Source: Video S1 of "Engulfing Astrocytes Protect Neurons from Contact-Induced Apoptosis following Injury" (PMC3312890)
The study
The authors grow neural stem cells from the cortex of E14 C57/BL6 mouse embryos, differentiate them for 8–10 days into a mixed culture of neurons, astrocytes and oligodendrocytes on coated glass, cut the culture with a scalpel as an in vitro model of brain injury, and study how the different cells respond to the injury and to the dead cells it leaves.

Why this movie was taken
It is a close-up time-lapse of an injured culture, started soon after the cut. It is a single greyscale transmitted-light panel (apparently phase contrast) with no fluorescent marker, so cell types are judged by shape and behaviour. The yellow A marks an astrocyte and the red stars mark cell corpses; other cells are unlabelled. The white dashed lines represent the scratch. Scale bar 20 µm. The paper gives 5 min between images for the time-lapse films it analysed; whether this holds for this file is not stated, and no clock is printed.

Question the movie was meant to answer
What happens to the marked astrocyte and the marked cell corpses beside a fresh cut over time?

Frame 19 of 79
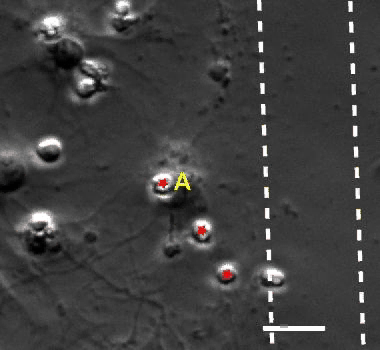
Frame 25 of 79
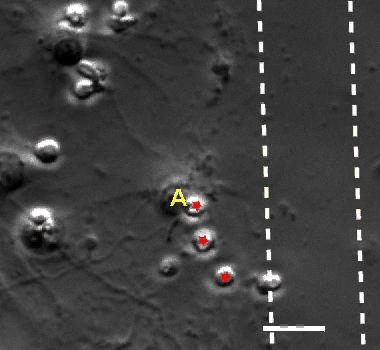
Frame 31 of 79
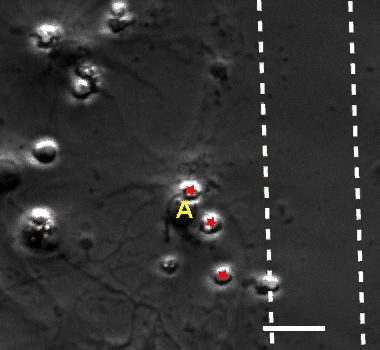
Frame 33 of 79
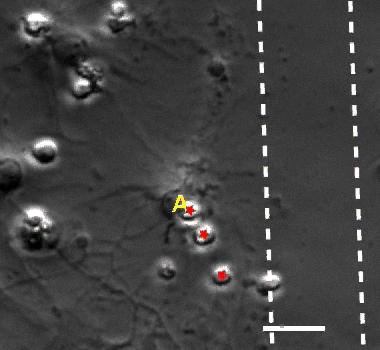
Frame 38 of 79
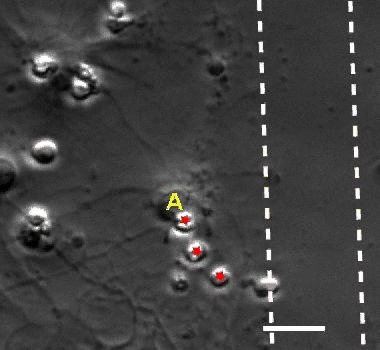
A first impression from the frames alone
The first corpse orbits the nucleus and reverses direction, while the other two only move in and out. Seen: in the sampled frames the first corpse goes most of the way round the nuclear region in one sense (19-29), returns the other way (29-41), is thrown to the far side (43), and later repeats a sweep and reversal (63-70, then 72-79). It stays close to the nucleus throughout. The second and third corpses never cross to the far side; they are pulled in and slip back. Inference: the first corpse may be in a different mechanical state, such as inside a vacuole coupled to perinuclear microtubules or a rotating nucleus, or stuck to the cortex over the nucleus. A purely inward surface flow would not by itself explain reversing orbits. Persistent roundness and halo do not decide inside from outside.

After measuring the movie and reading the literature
Captured dead cell wanders irregularly around astrocyte nucleus
In one astrocyte, the nearest of three captured or approaching dead cells (1 of 3) kept shifting from side to side around and across the nucleus while the other two stayed on one side; the movement is real, but in this film it was not shown to be an orbit.

What cannot be said comes first. This film cannot show whether the corpse is inside the astrocyte, whether the nucleus rotates, or what moves the corpse, and the test for orbiting was not passed in the one marked cell.

Three dead cells lie beside a fresh cut, and an astrocyte pulls the nearest in. The first reader saw it circle the nucleus and reverse while the others only moved in and out.

At full frame rate the contrast is real, for 1 of 3 corpses in one astrocyte. From frame 19 the first corpse remains 3.3-11.1 um from the astrocyte label and visits every side. The second never comes closer than 7.4 um, the third 18.5 um, and both stay lower right. The reported sweeps exist: +273 degrees over frames 19-28, -162 over 28-41, -156 over 42-46, +51 over 62-70, -214 over 72-79. Nuclear centres placed by eye agree.

The word orbit is too strong. Many steps within sweeps go backwards (6 of 9 and 8 of 13 in the main sense). Successive angular steps correlate at 0.19; a confined random walk does as well in 6-17% of runs, although the test detects clean synthetic orbits in at least 90%. The corpse lies within about a nuclear radius of the label in 24 of 61 frames, so it often overlaps the nucleus in projection. The nucleus moved 9 and 6.5 um itself at 18-19 and 41-42.

Some results point the other way. Around a fixed point on the dish, persistence is higher (0.29, same sign 71%). Steps of corpses 1 and 2 correlate at about 0.4. A neighbouring astrocyte has one corpse whose swings exceed the random walk (lag-1 0.52, p < 0.001), beside a fixed pair. But its nuclear position is rough and the corpse stays in the upper sector in 97% of frames. Video S2 shows the same cell, so there are no independent repeats in four other movies.

The simplest reading, an inference, is that the corpse is held at the soma and tugged irregularly by an active cell; the others fail to circle because they never reach the nucleus. A motor-driven vacuole or a rotating soma is not excluded; the authors say their films could not tell inside from outside.

Fig 3A shows the first corpse on the far side at 3 h and back at 6 h; the passages read report gathering, not circling. Perinuclear phagosome motion is familiar in macrophages. What remains new is small: a description of one corpse's irregular path.

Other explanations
1) Engulfed corpse in a vacuole moved by motors or cytoplasm (about 20%). For: the Fig 2 legend describes spacious vesicles holding dead cells; it stays close. Against: round bright halo persists, which does not decide; no membrane marker; the authors say inside/outside was indeterminable from their films. Untested.
2) Rotating nucleus or soma carrying the corpse (about 10%). For: in S4 vacuole and granular mass both change side about A (seen only); persistent swings of the neighbour's corpse. Against: overlap with the nucleus in 24 of 61 frames does not fit a rigid ring. Untested: nucleoli cannot be followed under the label.
3) Nucleus swings past a passive corpse (about 6%). It contributes at 18-19 and 41-42, but corpse-A step correlation is 0.08/0.02 and 3 of the 6 large jumps listed are mainly the corpse.
4) Label placement, drift or identity swap (about 4%). Labels fit the pixels, drift is small, corpses are separable at full rate.

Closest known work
Nearest: PMC3312890 (source; passages and Fig 3 opened). Same: same cell and corpses, gathering toward the cell body. Left as new: only the description that 1 of 3 corpses visits every side of the nucleus with reversals. PMC5719076 (passages opened): macrophage phagosomes; 3 um beads move persistently to the nucleus, 1 um ones back and forth; differs in cell type, known internalisation, small cargo; no circling described in the passages read. PMC9512794 (passages opened): phagosome translation and spin about its own axis in macrophages; not motion around a nucleus. PMC10276914 (passages opened): human astrocytes store corpses; no such motion in the passages read. PMC5954897, PMC11130734 (abstract openings only): bidirectional phagosome motion on microtubules in vitro. Six searches returned nothing closer, which does not show absence.

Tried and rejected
Identity swap or annotation error (rejected). Drift (rejected). Nucleus alone moving (rejected as whole cause). By-eye nuclear centres: same picture as A. Fixed substrate centre: higher persistence than A, no null run, so it does not support my reading. Nucleolus tracking: not possible. Engulfment from halo: not decidable. Neighbour's statistic: passes the test, but its nucleus is an automatic darkest-spot position that sometimes sits off the nucleus, so weak. Following the marked corpse past frame 79 in S2: outside that field. Not run: measurement of S4, a null for the fixed centre, power for weak or intermittent orbits.

